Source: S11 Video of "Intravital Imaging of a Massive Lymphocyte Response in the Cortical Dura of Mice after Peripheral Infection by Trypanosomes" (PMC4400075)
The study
The authors infect reporter mice with Trypanosoma brucei brucei GVR35, a model of sleeping sickness, by intraperitoneal injection. They then use a two-photon microscope to look through the thinned skull of the living, anaesthetised mouse at the cortical meninges and superficial brain, and follow T cells, dendritic cells and trypanosomes at different times after infection.

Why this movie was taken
It is part of the description of T cell behaviour in uninfected mice and at different stages of infection. This mouse is at 27 days post infection. T cells, shown in red, express a fluorescent protein under the human CD2 promoter (probably DsRed; the caption does not name it). No other marker is evident in the frames seen. A single panel shows a 3D reconstruction of a Z-stack in perspective, with a white reference grid; 1 grid unit = 21.34 µm. The printed clock runs from 0 to 21 min 8 s over 60 frames, about 21.5 s apart. Exact stack depth is not given for this movie.

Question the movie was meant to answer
How do T cells in the meninges behave over time at this stage of infection, and do individual cells differ from one another?

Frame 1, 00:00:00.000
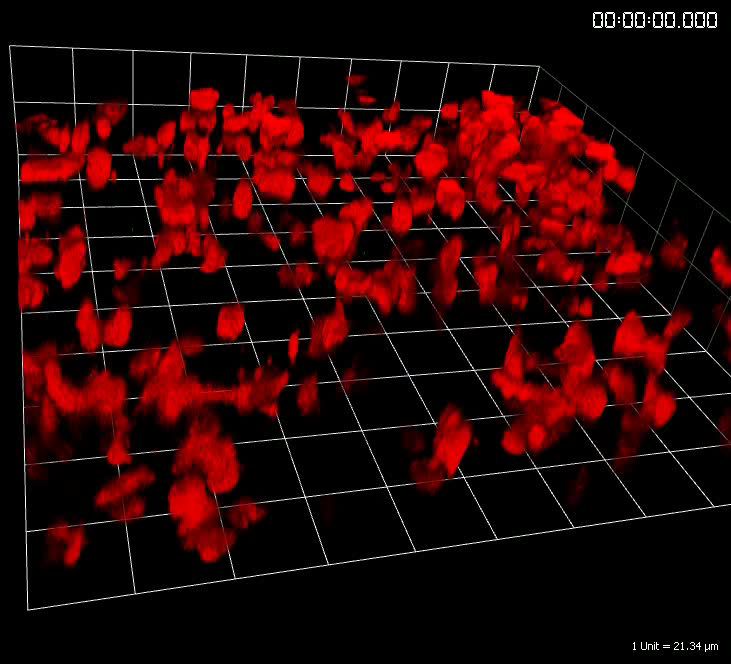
The meninges, the membranes wrapping the brain, carry vessels, cerebrospinal fluid and resident antigen-presenting cells. In healthy animals a small population of T cells patrols them. T cells generally crawl by amoeboid movement, and slow or stop when they engage antigen on dendritic cells or macrophages, or when adhesion and confinement hold them. In this model, parasites, T cells and CD11c-positive cells are thought to gather mainly in the dura, the outer membrane just under the skull (PMC5595162); no bone, collagen or vessel signal here confirms the layer. The movie asks whether the T cells patrol, dwell or do both.

The tissue already holds a heavy T cell infiltrate: well over a hundred CD2-reporter-positive bodies appear in a field ten grid units wide and about two deep, roughly 210 by 40 µm. Many single cells are about half a unit across, roughly 10 µm, which fits activated lymphocytes, though poorer axial resolution probably stretches some along the depth, the upright direction here. They are unevenly spread, packed into a dense aggregate at one far corner and smaller clumps elsewhere, with isolated cells and nearly empty spaces between. Vessels, local chemokine or antigen-presenting cells could organise this pattern, but none is labelled. Some cells are rounded and others elongated, hinting at mixed behaviour; a single time point cannot show which are moving.

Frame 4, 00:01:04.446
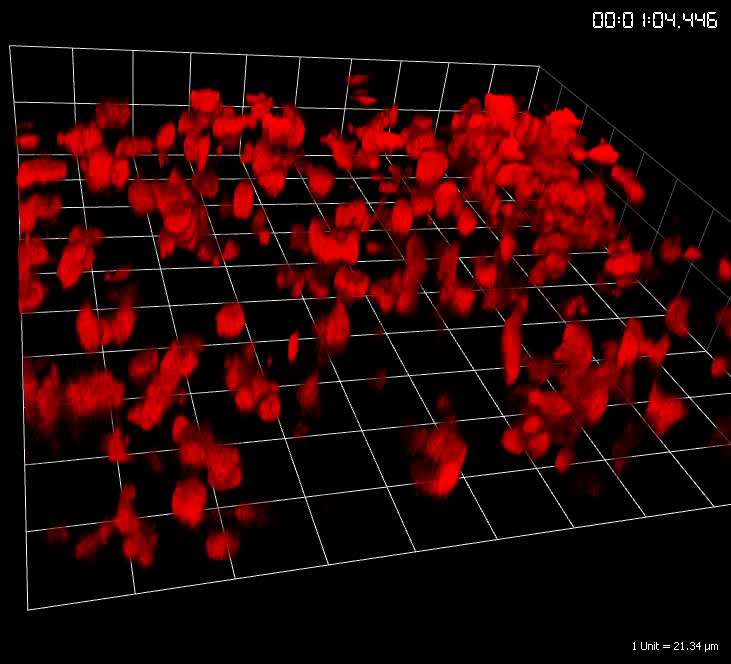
The T cells are behaving in two ways at once: some crawl and reshape within a minute, while immediate neighbours hold station. A rounded cell and a nearby pair barely move, which rules out whole-tissue drift as the cause of the changes around them. Near them, a thin strand linking two clumps breaks within about 20 s and its remaining stub fades, while the clump at one end draws out into a slanted column. This could be a cell pulling in its trailing uropod, or an elongated cell moving off. In the foreground, a fused-looking mass resolves into separate bodies, so at least some clumps are loose, changing contacts.

Shifts of up to roughly half a grid unit, about 10 µm, fit amoeboid crawling driven by actin at the front and myosin contraction at the rear. The dense far aggregate keeps its outline despite small internal rearrangements. The stationary cells may be held by antigen-presenting cells, adhesion or crowding; one minute is too short to call them arrested.

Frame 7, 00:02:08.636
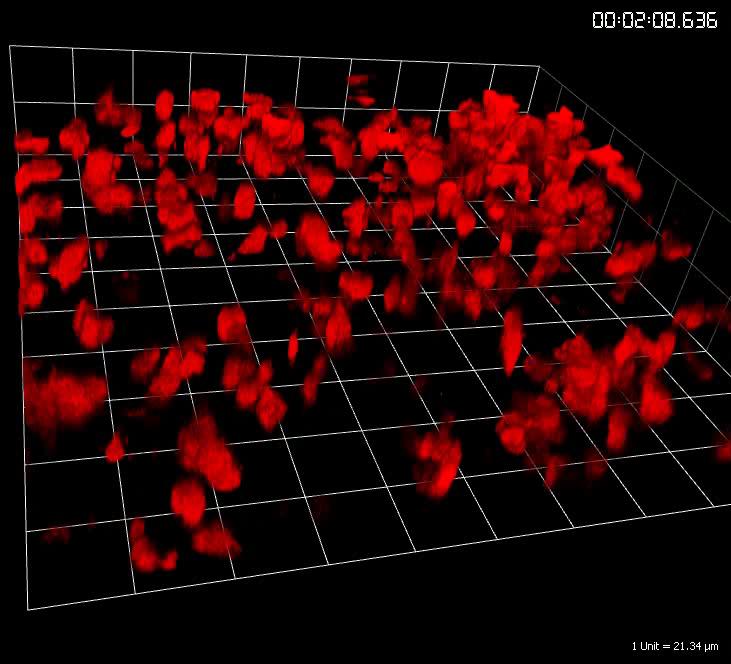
The T cells keep exchanging contacts, so the clumps are at least partly assemblies that cells join and leave. One cell at the edge of a clump steadily separates from it over about 40 s and comes to rest against, or over, the neighbouring clump. It covers just under half a grid unit, roughly 9 µm in a minute, a plausible speed for amoeboid crawling. On the far side of the clump it left, a small rounded body elongates and moves clear, as expected when a T cell polarises before migrating. Elsewhere, one of two cells joined by a narrow bridge closes on its partner until they appear as one compact body; this may be true contact or just overlap in depth.

The rounded cell, an upright oval neighbour and a thin flattened cell have now held position for another minute amid this traffic. The thin one is only about 3 µm across, narrower than a lymphocyte, so it could be a squeezed cell, a process or a fragment; the two full-sized cells are better evidence of retention. Local tethering probably explains this better than general sluggishness, but antigen engagement, adhesion and a pause remain indistinguishable. The dense aggregate rearranges internally without dispersing.

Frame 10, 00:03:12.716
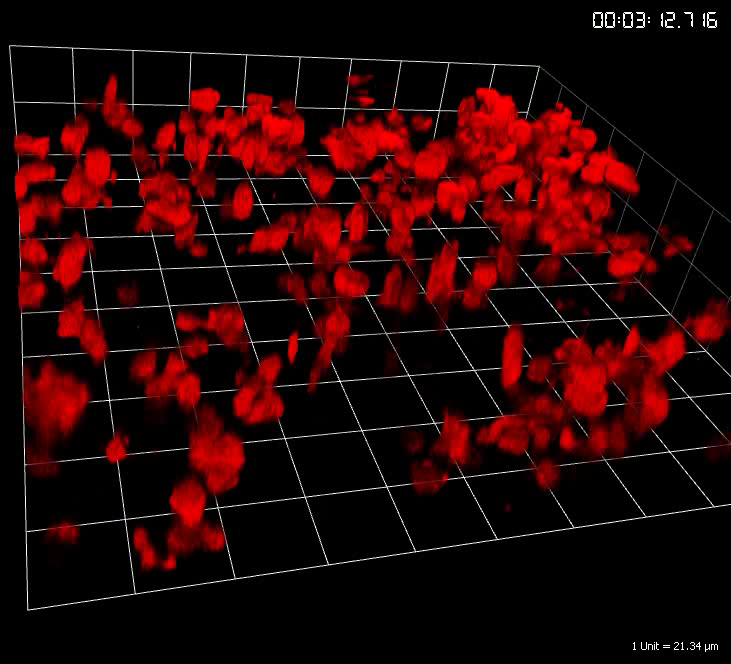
The T cells keep separating, reaching and rejoining, while some neighbours stay anchored. Beside a compact, previously isolated-looking cell, a small lobe appears within about 20 s, lengthens into a point, and by the end reads as a nearly separate body about half a grid unit away. A second T cell probably crawled out from behind the first; a protrusion from the cell itself is possible, but division is unlikely in a minute.

Nearby, an angular cell stretches toward an adjacent clump and becomes part of a nearly continuous chain, while the isolated foreground cluster parts into two bodies. Such gains and losses support transient associations, although overlap in depth may mimic contact.

At the far edge, one rounded cell vanishes between successive time points, so it probably crawled away or behind others. The upright oval and thin flattened cells hold position for a third minute, strengthening the case for local retention, whether by antigen-presenting cells or adhesion. The dense aggregate reshapes at its margins but persists.

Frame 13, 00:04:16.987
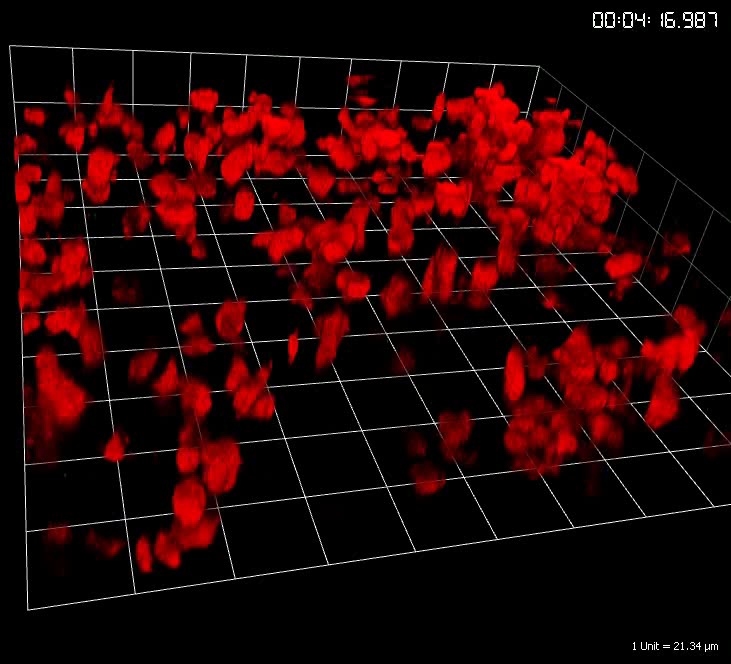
The T cells are now gathering as well as dispersing. In one foreground cluster, next to a slender upright cell, a loose spread of bodies resolves between about 3:34 and 3:56 into a compact rosette of rounded cells roughly one grid unit across, and it is still there at the end. Convergence on a shared antigen-presenting cell or adhesive site could produce this, but no such partner is labelled, and cells moving in depth could exaggerate it.

Elsewhere, an angular cell rounds into an oval and loses its link to its neighbours within about 20 s, then stays put, as if it had withdrawn its protrusions. An elongated cell pulls in its trailing strand, consistent with uropod retraction, and one cell moves off the flank of a clump.

The upright oval and the thin flattened cell hold for a fourth minute. The slender upright cell instead slides about 7 µm along its own long axis, apparently in depth, without shifting sideways, so it is crawling in place-bound fashion rather than fixed. The dense aggregate reorganises but persists.

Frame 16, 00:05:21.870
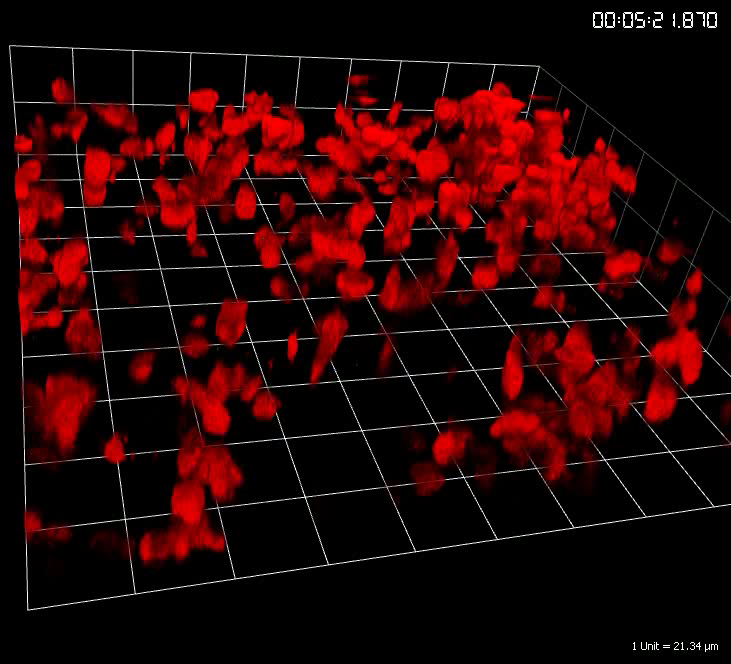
The T cells are swapping partners within about a minute, and last minute's rosette has proved short-lived. Its rounded cells loosen by about 5:00 into an irregular, slanted group, so lasting engagement of the whole group with one antigen-presenting cell looks less likely than a brief meeting or overlap in depth.

Elsewhere, a compact trio opens up: one cell is left behind as a separate rounded body while the others shift toward a neighbouring pair, which has itself drawn into one slanted shape. By the end they form a branched group. At another clump's edge, a horizontal T cell breaks away and becomes an upright oval over about 40 s, while farther back an elongated cell stretches into near-continuity with an adjacent clump.

One slanted cell lengthens a tapered end without moving its body much, either a probing protrusion or a stretched uropod. The thin flattened cell beside it holds for a fifth minute, so individual differences persist at close range. The dense aggregate changes internally but remains in place.

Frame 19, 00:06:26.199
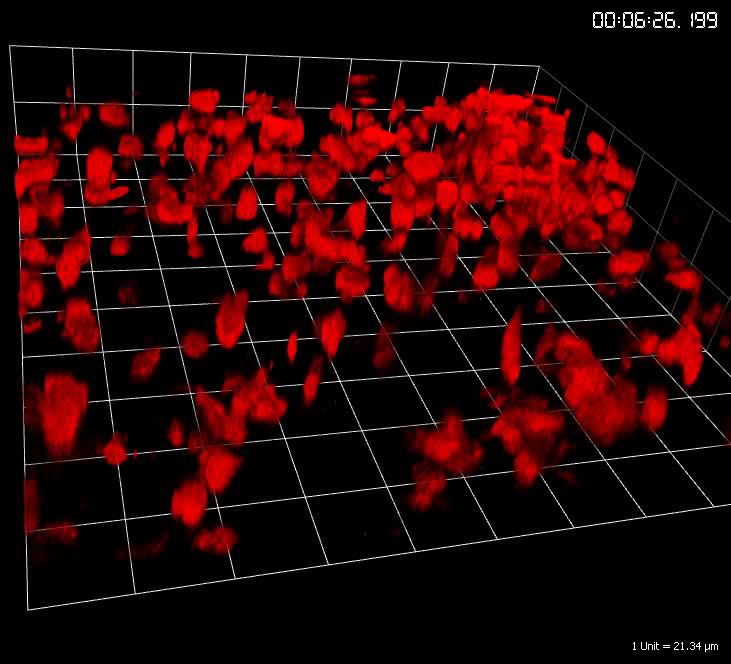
The T cells are still parting and regrouping at single-cell pace, and one ambiguity from the last note now resolves. The tapered end of the slanted cell comes away between about 5:43 and 6:04 and remains a separate body, so it was more likely a second T cell lying end to end with the first than a uropod or probe, although a shed fragment is possible. The upper body stays behind, compact, while the thin flattened cell beside it holds for a sixth minute.

Across the field, two neighbouring clumps close their gap over the same 20 s and become one slanted column. Cells converging on a shared site could do this, as could overlap in depth. Next to them, the slender upright cell sharpens at one end and then slides about 7 µm that way, reversing its movement of around 4:00. Its pointed end therefore behaves as a leading front, yet the cell keeps to the same narrow path. In the foreground, a broad, low group breaks up, leaving one small body. The dense aggregate persists, with rounded cells more distinct at its near margin.

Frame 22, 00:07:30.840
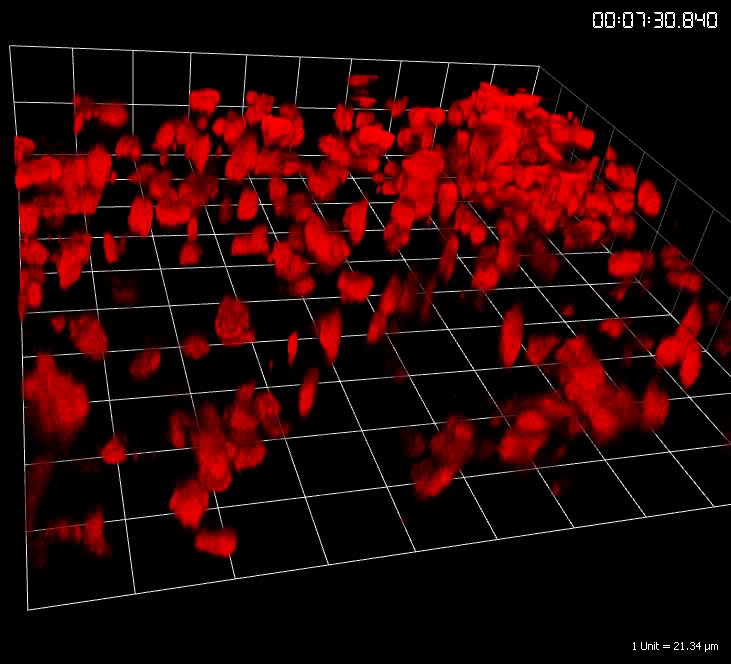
The T cells keep switching between polarised and rounded states, and a change of shape need not mean travel. A slanted, elongated cell fills out into a broad oval within about 20 s and stays there to the end, as though it had lost its front-rear polarity and paused. The rounded cell beside it holds, and the thin flattened cell reaches a seventh minute.

Others relocate. Toward the far side, a small cell splays into two prongs by 7:09, then becomes one upright body a few micrometres to one side, which fits a new front advancing while the rear retracts, though two overlapping cells could look similar. An oval cell also appears in a gap within 20 s; crossing from the clump would be unusually fast for a T cell, so it probably emerged from behind a neighbour.

At the dense aggregate's edge, a speck becomes a full-sized cell almost in place by 7:09, suggesting movement through depth, probably into the imaged volume. The aggregate itself broadens, covering about 15% more of the view by 7:09 than in the first four minutes, as if T cells were joining or spreading within it.

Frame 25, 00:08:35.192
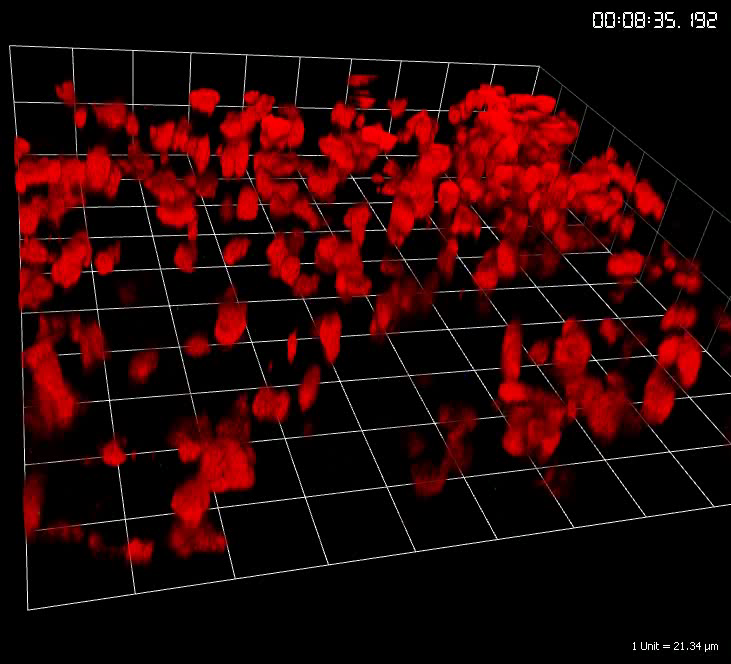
The T cells continue to leave some groups while joining others. At the edge of the foreground clump, one cell separates between 7:52 and 8:13, rounds up and then stays as a distinct body close by, so detachment need not lead straight into migration. Near the opposite side, a cell elongates and closes on a neighbouring group until they touch, while a small lobe from another clump reaches the base of the slender upright cell. These fit polarised cells making new contacts, though overlap in depth could mimic both.

Farther back, an oval cell first abuts its neighbour, then is gone as a separate body 20 s later, so it probably slid behind or against it. Near it, a stack of thin discs about one cell wide is present only at 8:13, as expected if a cell moved while the slices through it were being taken. A broad horizontal cell contracts stepwise into a small spindle, through reshaping or turning.

The thin flattened cell holds for an eighth minute. The dense aggregate's flank opens a gap by 8:13 that persists to the end, and its recent broadening partly reverses, so its membership or packing changes over minutes.

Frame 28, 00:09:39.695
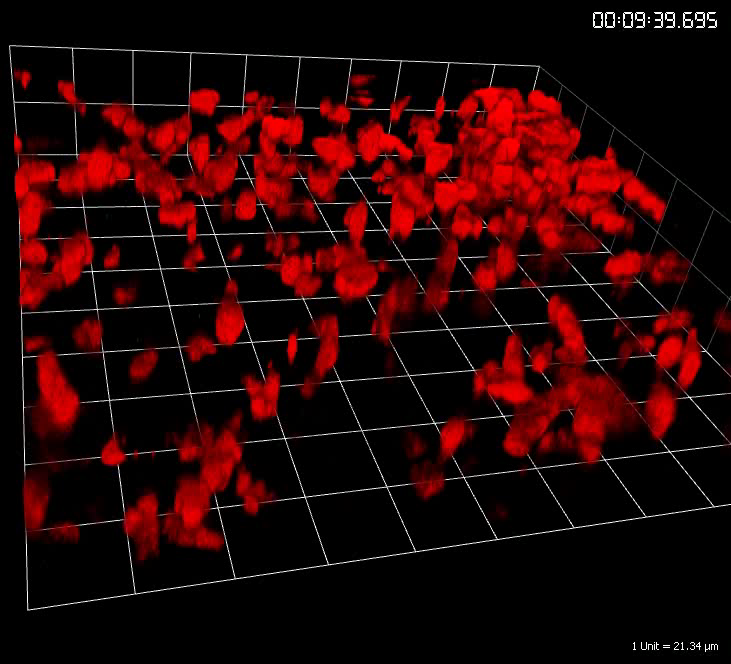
Several T cells are polarising and stretching out of their groups, most clearly in the loose cluster on the near side of the dense aggregate. There, a broad oval cell sharpens at one end by 8:56 and draws out by 9:18 into a slanted column nearly one grid unit long. This fits a T cell advancing a front while its rear lags, although two cells in single file would look similar. Beside it, a short body at the foot of an upright cell becomes a rod about 20 µm long by 9:18, then shortens and leaves a small lobed body at its end. That may be a stretch and recoil, or two cells briefly aligned.

From the foreground clump, a lobe pushes out and becomes a nearly separate cell. In mid-field, the two bodies that parted around 6:04 are again end to end, so they are probably two cells remaking contact, or overlapping in depth. The thin flattened cell holds for a ninth minute, and the dense aggregate persists.

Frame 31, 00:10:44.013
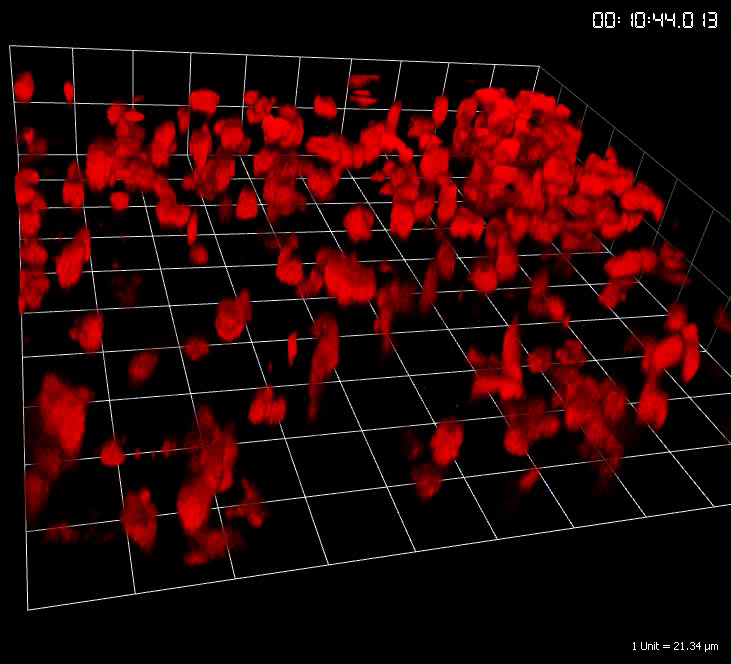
The T cells are switching between extended and compact shapes, mostly without travelling far. In mid-field, a pear-shaped cell gives up its pointed end by 10:22 and becomes a stout oval with a lobe on one flank, and a two-pronged cell draws in both prongs over the same period. Both stay almost in place, so they are probably withdrawing old protrusions and testing new directions.

Other cells stretch instead. In the foreground group, an upright cell extends a sharp tip between 10:22 and 10:44, while the neighbouring mass loosens into smaller bodies.

Toward the far side, two thin discs appear in an empty gap at 10:22; one is replaced by a rounded cell at nearly the same spot and the other is gone 20 s later. Such flat shapes could be cells caught in only a few optical slices, perhaps moving fast or in blood flow, but no vessel is labelled.

The thin flattened cell holds for a tenth minute, and the dense aggregate persists.

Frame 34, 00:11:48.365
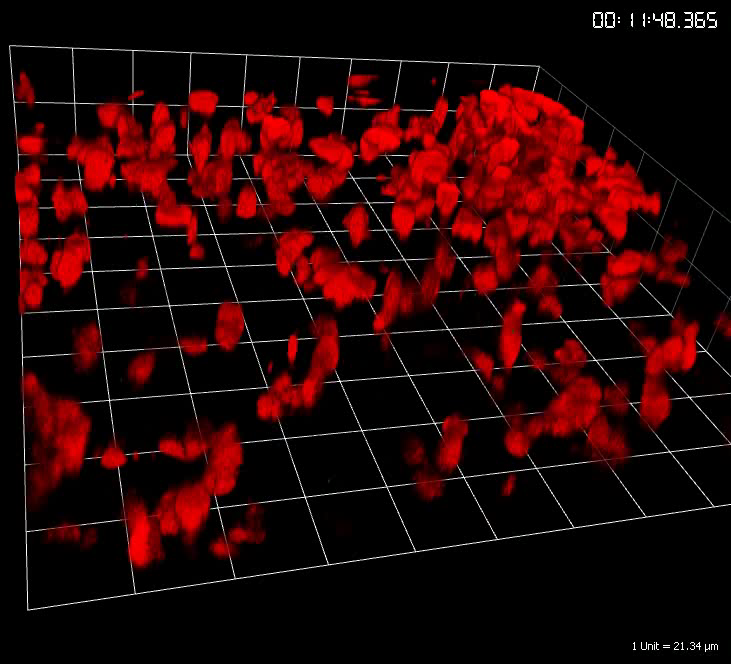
The T cells are building new contacts in some places and rounding up in others. In mid-field, the lower part of the end-to-end pair stops pointing straight down, shortens by 11:05, then turns by 11:26 toward a compact neighbour that has barely moved. By 11:48 small lobes bridge the gap, of roughly half a grid unit. The lower cell probably crawled or reached across, though overlap in depth could look the same.

In the foreground, a tapered body emerges from the hazy top of the clump at 11:05 and becomes a two-lobed side arm by 11:48, while another small body fills the space between the clump and the cell beside it. These look like cells leaving or spreading along a clump's margin.

The stout oval grows more compact, losing its flank lobe by 11:26. The slender upright cell does the opposite: its sharp tip leads the whole body about 10 µm along its axis and clear of the bodies at its foot, so here a new point did become an advance. The thin flattened cell holds for an eleventh minute. The dense aggregate reaches its broadest, about a fifth more of the view than in the first minutes.

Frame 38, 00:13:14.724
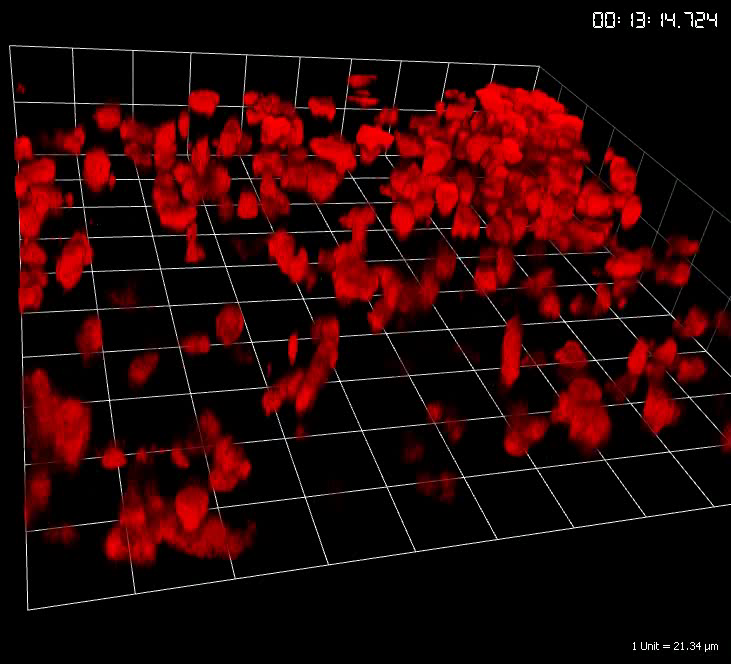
The T cells are dispersing from small groups more than they are gathering. Toward the side near the dense aggregate, a branched chain comes apart: its lower cell separates by about 12:31, and by 13:14 the rest have fanned out as distinct bodies. Behind it, a clump sends a lobe downward by 12:31, which resolves into several small bodies in the gap. Cells peeling away one after another would look like this, so these contacts were probably loose.

At the aggregate's outer flank, a protruding lobe draws in and leaves two rounded cells at the margin, again suggesting turnover there. Its centre keeps its outline, but the cells within it cannot be followed singly.

Other cells gather. In the foreground, low side bodies close on the main clump and become continuous with it, while a broad mass and its neighbour compact together. An upright foreground cell fades to fragments by 12:53, probably through movement in depth. The slender upright cell reverses at about 12:00 and slides some 6 µm back along its own track, while the thin flattened cell is still held past thirteen minutes.

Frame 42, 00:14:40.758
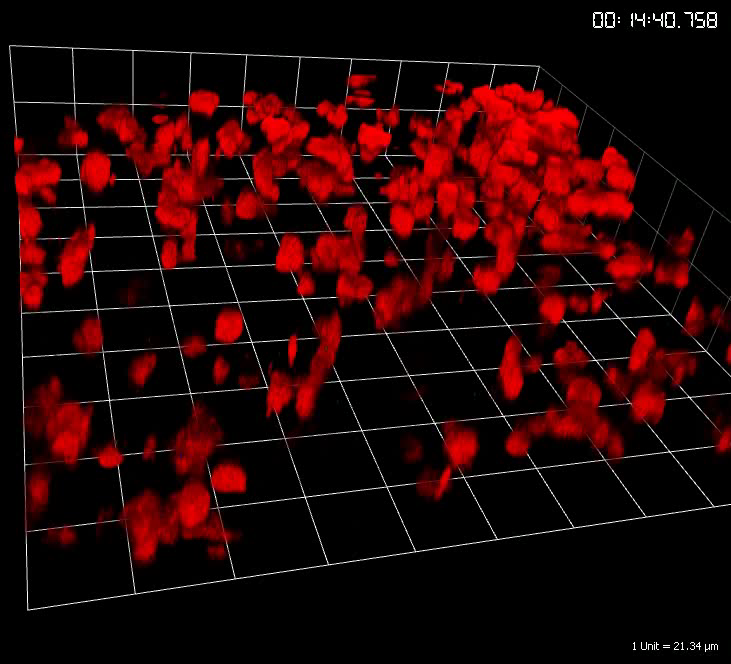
The T cells are spreading apart and linking up again, and contacts made minutes ago are being lost. In the near group beside the slender upright cell, a bulky clump draws out over about a minute until a branched arch reaches its neighbour by 14:19. Cells crawling along a shared vessel or stromal track would look like this, though none is labelled and overlap in depth could mimic it. The slender cell itself keeps sliding back, about 6 µm more.

In the sparse foreground, a faint fragment fills into a full-sized cell by 14:19, probably by moving up or down into the imaged volume. Farther along, a compact cell pulls clear of its group, and the low bodies that had joined the main clump thin out again. The bridge beside the end-to-end pair, seen since 11:48, opens by 14:40, so that contact lasted minutes at most.

Two cells near the dense aggregate merge into a slanted column reaching its margin, and a gap opens on its flank, but the aggregate persists. The thin flattened cell is still held past fourteen minutes.

